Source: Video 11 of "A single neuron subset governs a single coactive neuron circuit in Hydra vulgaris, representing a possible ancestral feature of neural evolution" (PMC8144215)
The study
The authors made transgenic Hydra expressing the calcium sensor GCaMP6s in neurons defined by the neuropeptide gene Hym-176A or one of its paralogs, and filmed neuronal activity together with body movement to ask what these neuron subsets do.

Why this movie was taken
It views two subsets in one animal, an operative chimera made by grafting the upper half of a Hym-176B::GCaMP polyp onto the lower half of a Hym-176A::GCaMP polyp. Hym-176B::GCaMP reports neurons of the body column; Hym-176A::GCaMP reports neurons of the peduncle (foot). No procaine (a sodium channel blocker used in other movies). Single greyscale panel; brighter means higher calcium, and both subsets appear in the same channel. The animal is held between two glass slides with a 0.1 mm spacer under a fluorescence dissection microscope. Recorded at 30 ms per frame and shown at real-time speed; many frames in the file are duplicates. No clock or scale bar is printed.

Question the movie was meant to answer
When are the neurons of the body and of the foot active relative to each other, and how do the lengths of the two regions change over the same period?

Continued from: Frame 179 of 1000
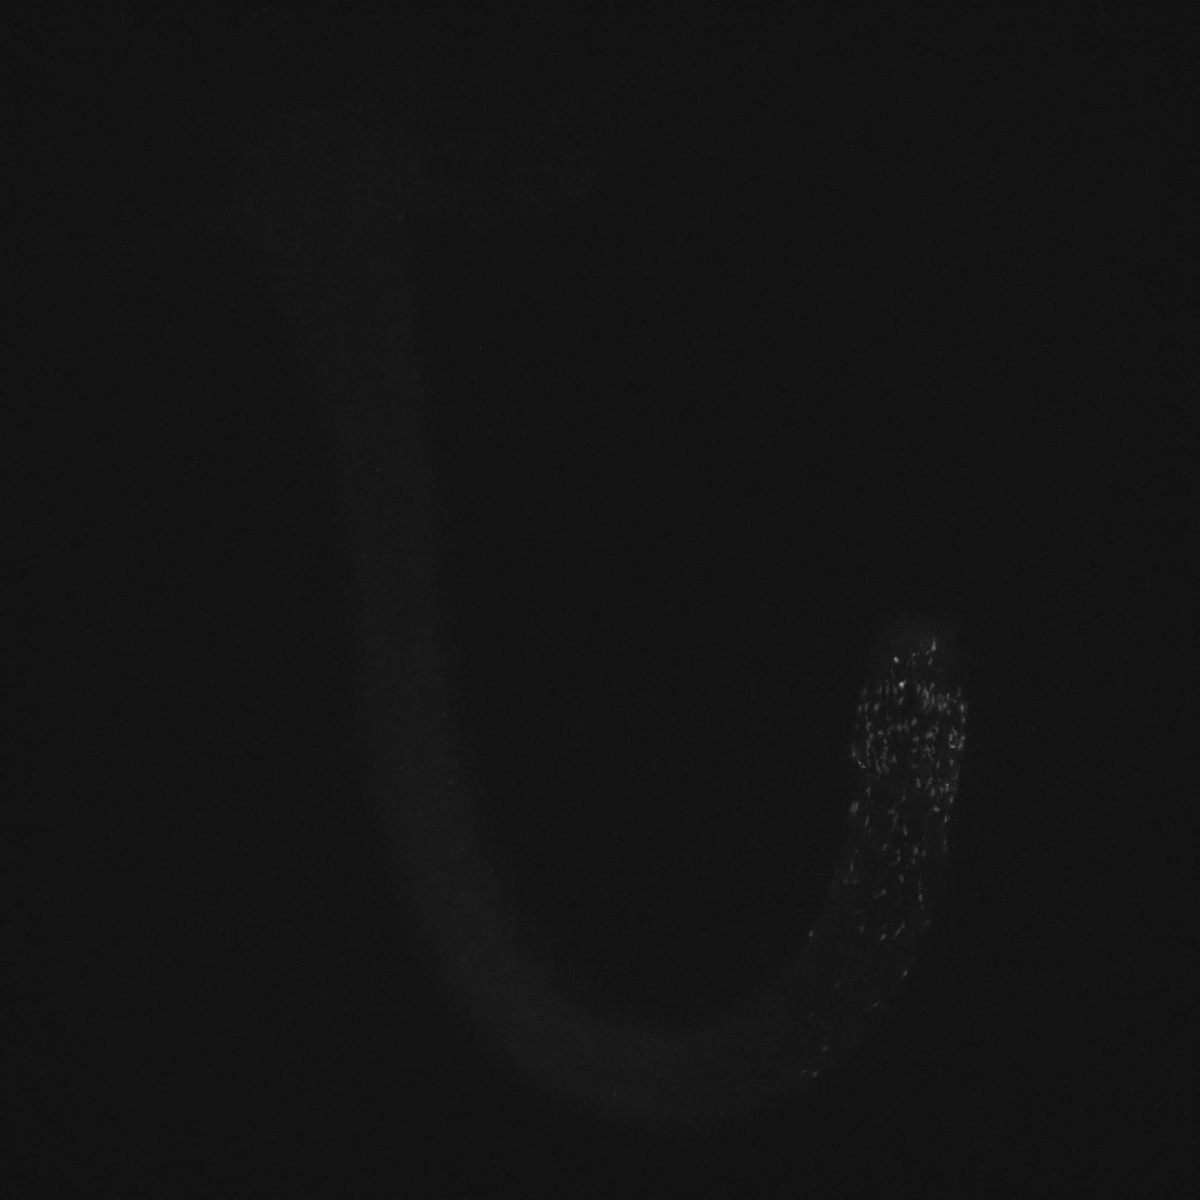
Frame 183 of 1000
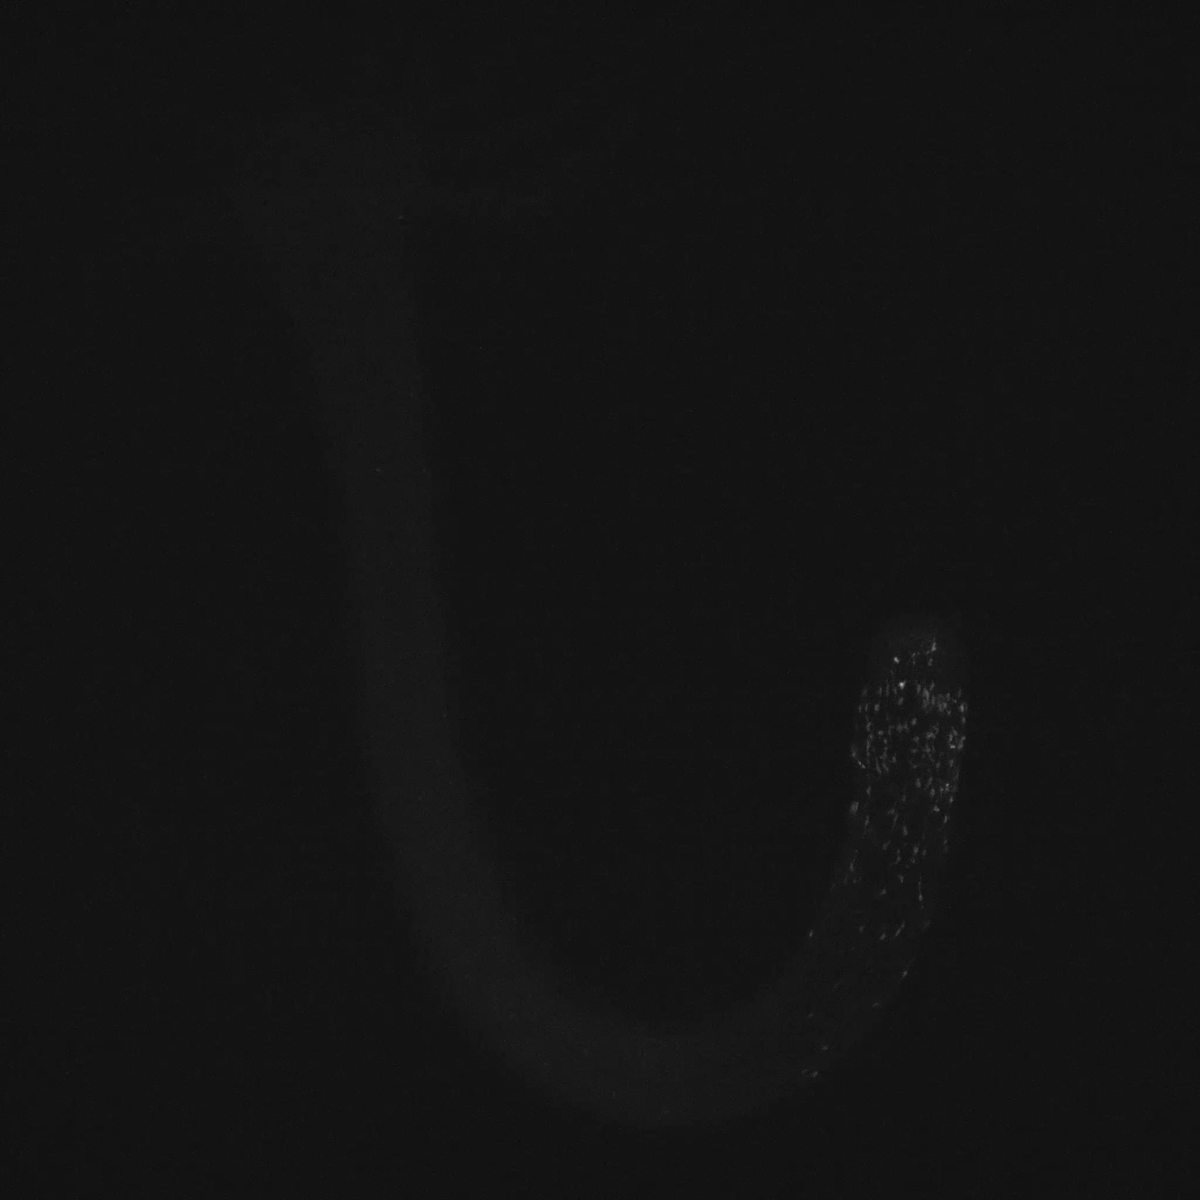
Both halves of the chimera stay quiet over these 120 ms or so, with no detectable calcium event and no shortening. Each recognisable Hym-176A neuron, from the few bright cells beside the basal disc to the sparse ones at the body boundary, keeps its place and its brightness relative to its neighbours, so the peduncle is neither firing in a new burst nor contracting. The Hym-176B neurons show no shared rise, and the column keeps its bend and width.

Small differences in the faint column and head outline are no larger than compression flicker, so they do not show weak body-neuron activity or tentacle movement. The longitudinal muscle probably remains relaxed because neither subset is driving it, but the order of body and foot firing is still untested.

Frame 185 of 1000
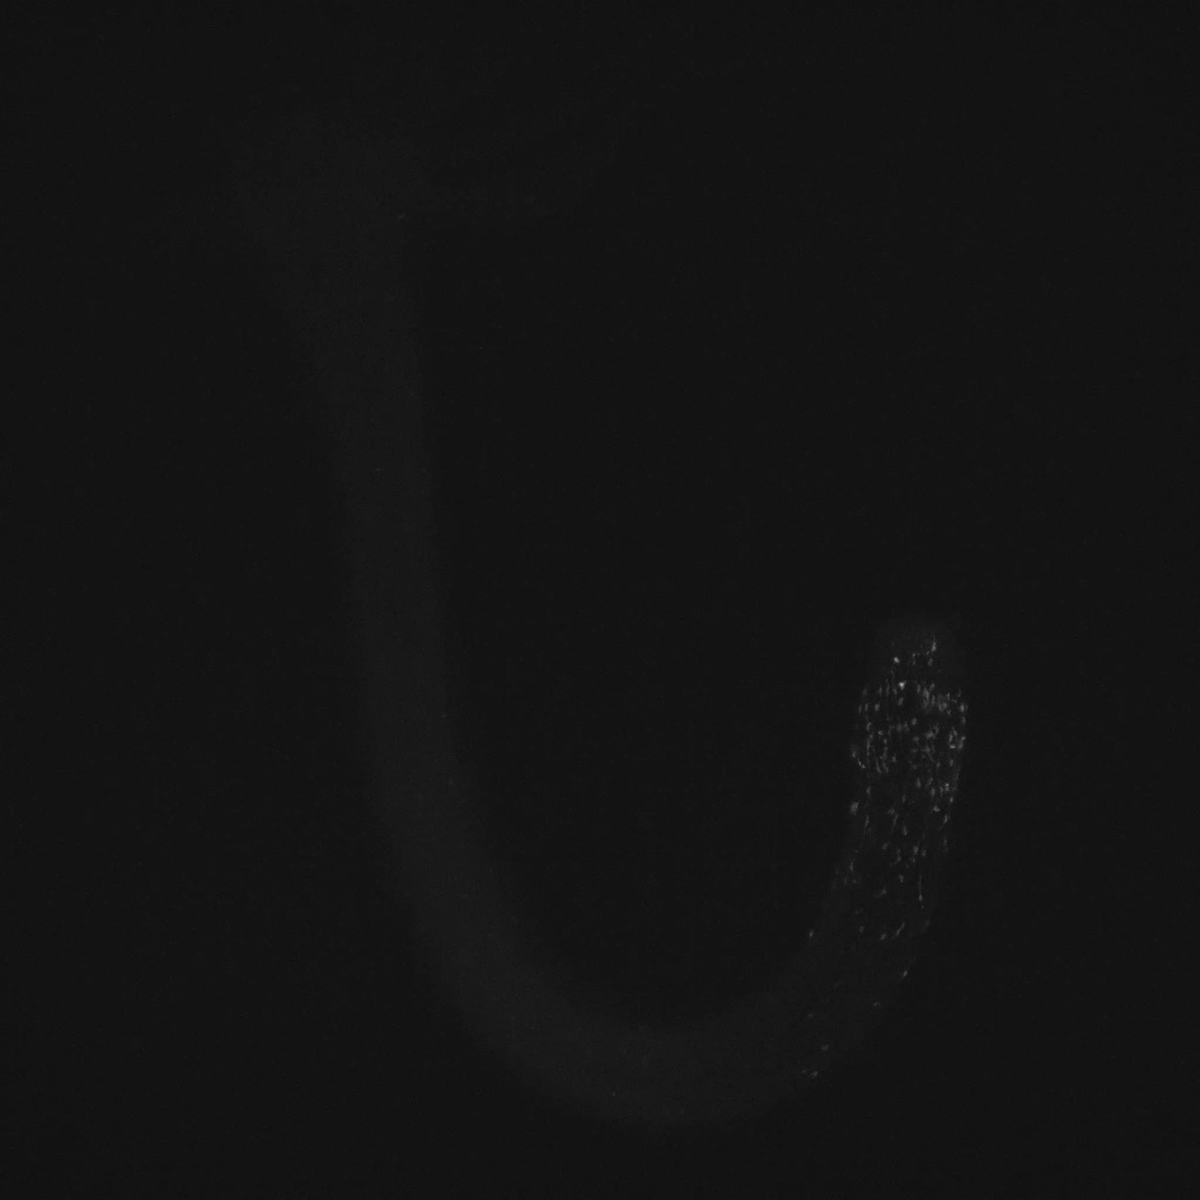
Neither neuron subset began a detectable calcium event over these 60 ms or so, and neither region shortened. The Hym-176A neurons keep their spacing and their brightness relative to one another, from the cells beside the basal disc to the last pair at the body boundary, so the peduncle muscle is not pulling them together. Along the inner edge of the column, one or two dim points are slightly clearer while others fade. Such isolated changes are within compression flicker and do not amount to a Hym-176B burst.

The column also keeps its bend and width, which fits muscle still at rest. An interval this short could miss the first part of a GCaMP6s rise, so it only extends the quiet baseline and leaves the order of body and foot activity open.

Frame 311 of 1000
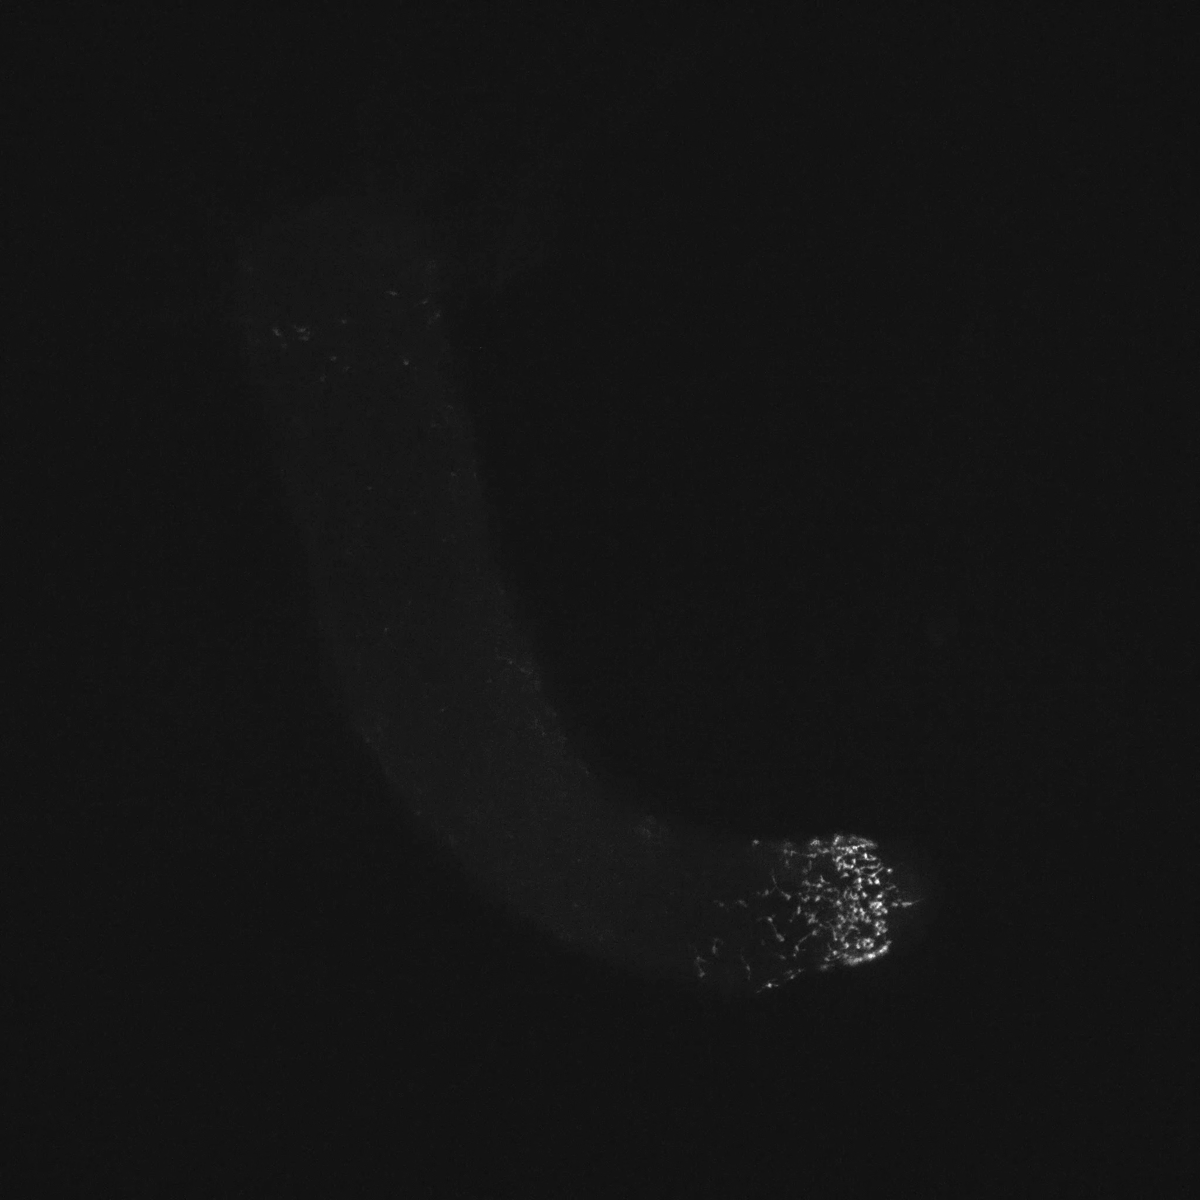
The polyp begins a contraction burst, and the body neurons fire just before the peduncle neurons. The quiet state lasts about another 0.9 s by file time. Hym-176B cells just below the head then brighten first, followed by others along the column; only about 0.1 s later do the Hym-176A cells brighten together, from the basal disc to the body boundary, with their neurites becoming visible. Muscle has not visibly moved when the first body cells light up, and the peduncle starts to move as its own neurons rise. This order favours neurons driving muscle and rules out crowding or movement as the cause of the first body signal. The sharp peduncle rise also confirms that the earlier signal was a low resting level.

Both regions then shorten together. The whole polyp falls to roughly two thirds of its resting length and the peduncle to about half, while the column thickens and loses much of its bend, as expected if longitudinal ectodermal muscle contracts around a nearly fixed gut volume. The peduncle signal peaks within about half a second and then falls steadily with no second rise, which fits slow GCaMP6s decay after one volley while shortening continues more slowly.

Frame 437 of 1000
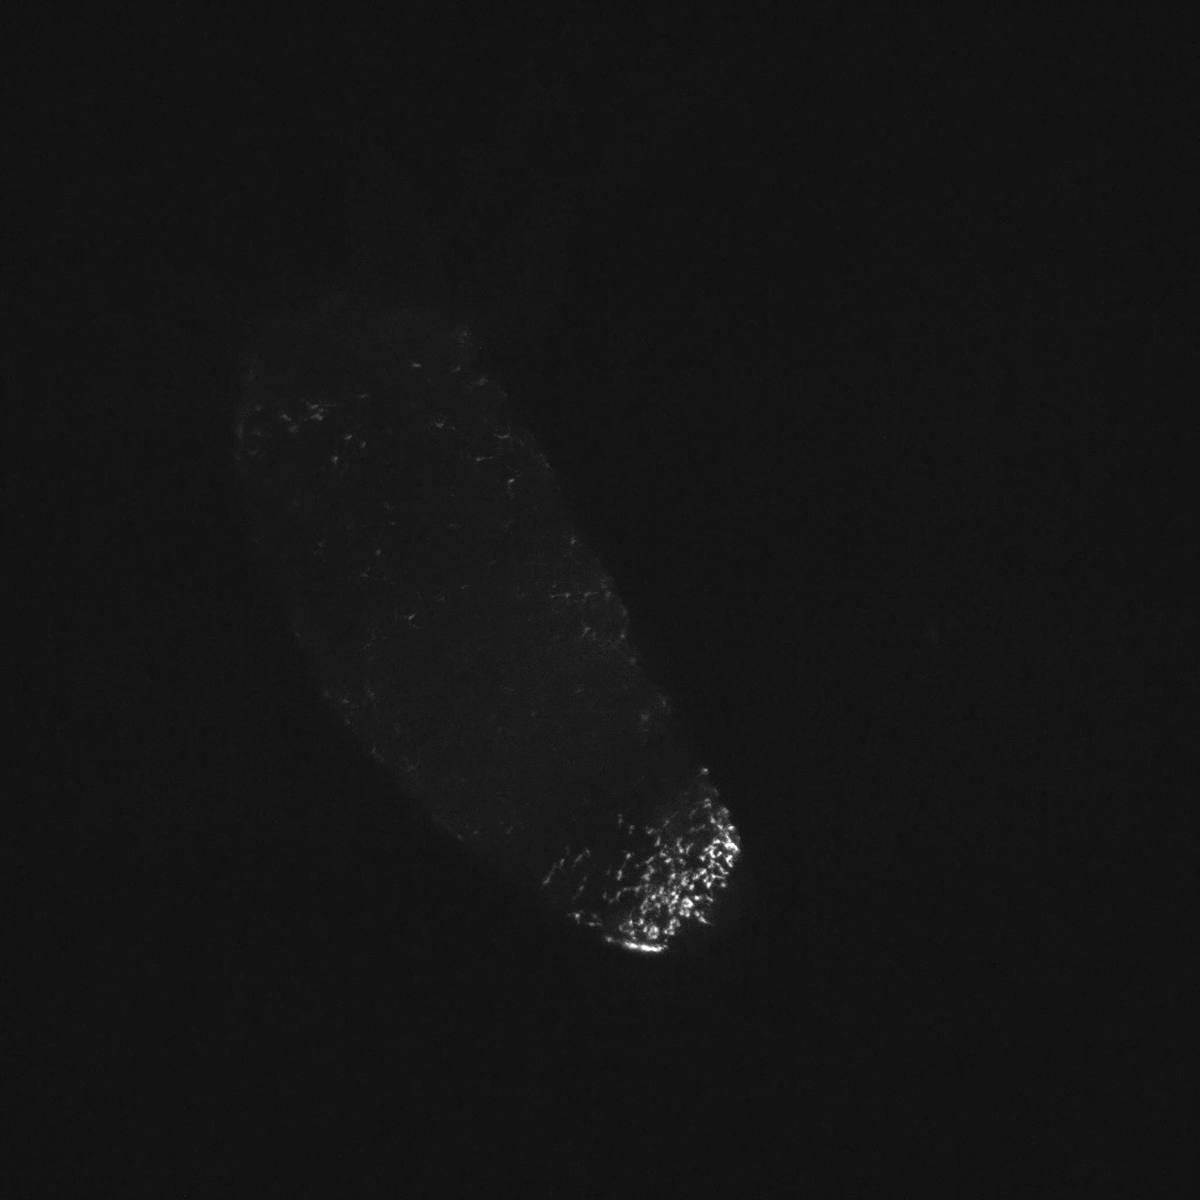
The polyp fires a second pulse, again led by the body neurons. For up to about 2.7 s beforehand, the Hym-176A neurons dim steadily and the few body points stay weak, yet the column does not re-extend but creeps about a tenth shorter, so muscle tone probably outlasts the calcium signal.

Hym-176B cells and short neurites then appear along the column, from below the head nearly to the foot, and are clearly brighter than in the first pulse. About one frame step later (some 60 ms by file time) the peduncle neurons jump. The shared rise among well-separated body cells makes activation much more convincing than crowding. The column then shortens by about another fifth, thickens and straightens, drawing the foot headward, and keeps shortening as the peduncle signal eases.

The two subsets are therefore co-active, with body slightly before foot, probably in successive pulses of one burst. This order suggests that excitation crosses the graft from body to foot, although both could follow a common unlabelled driver, and one frame step is near the time resolution of the movie.

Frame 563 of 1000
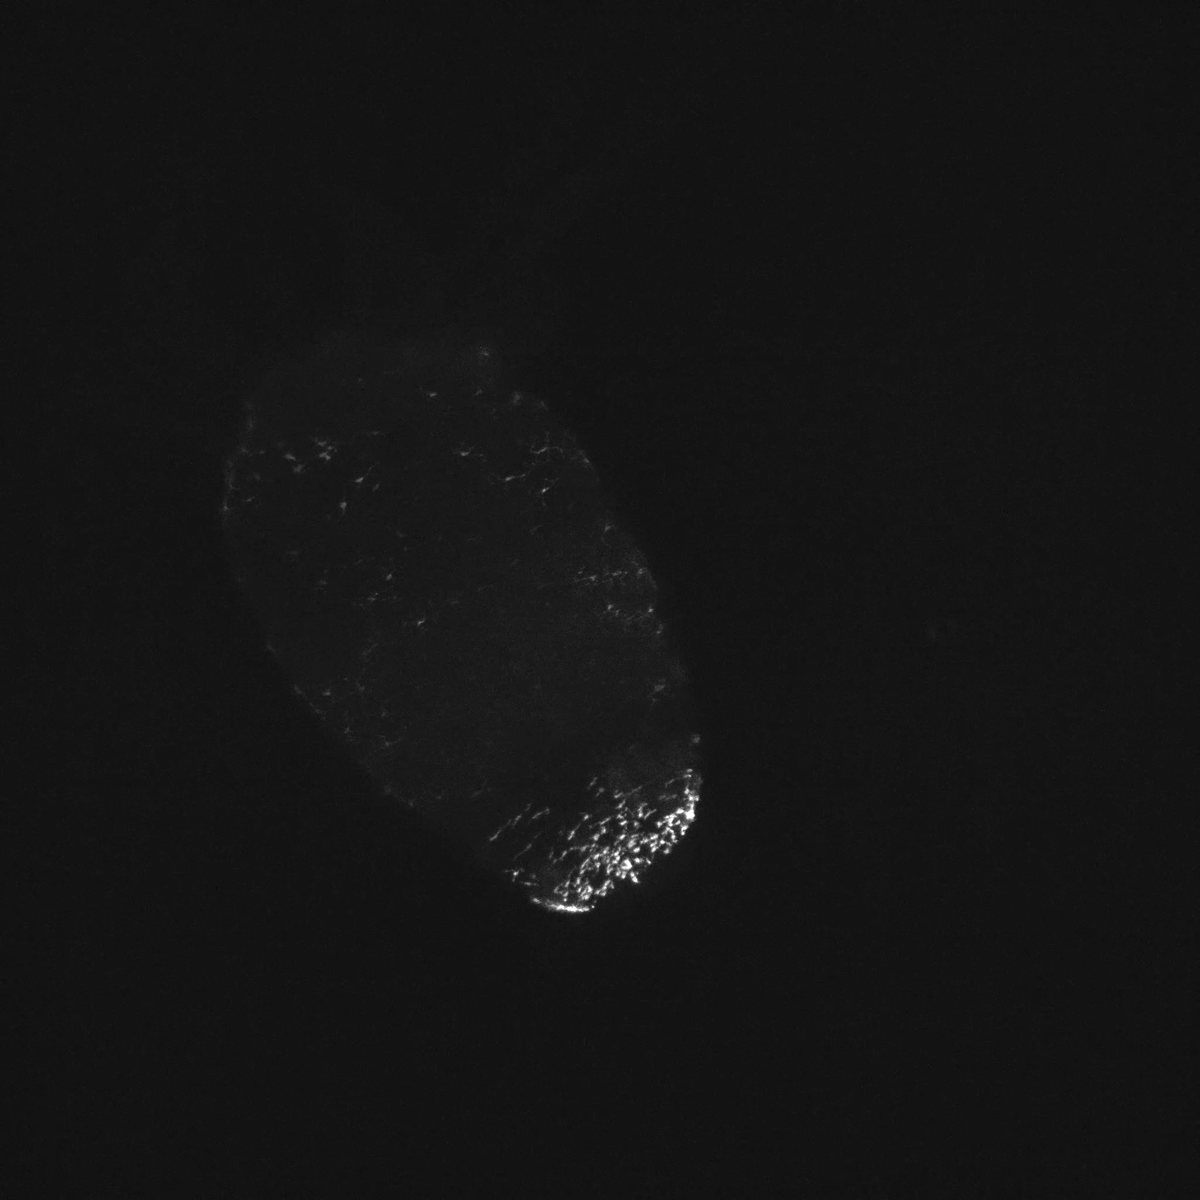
The polyp fires a third joint pulse of the same contraction burst, before it has relaxed from the second. For most of these 3.8 s at most, both subsets fade gradually while the column goes on shortening, quickly at first and then very slowly, and never re-extends. In the final 0.6 s or so, Hym-176B cells and their neurites brighten along the column, and about one frame step later (some 60 ms by file time) the Hym-176A neurons brighten from the basal disc to the body boundary. The head and foot then draw slightly closer, so the column becomes shorter and wider.

Peduncle neurons and their processes now lie in a short, broad band, with many stretched around the circumference, as expected if the ectoderm shortens along the axis around trapped gut fluid. The repeated pairing, again with the body first, strengthens the case for excitation passing across the graft toward the foot. Each pulse probably re-arms the muscle before tension decays, ratcheting the body shorter. The lead is only about one frame step, so its exact size is uncertain.

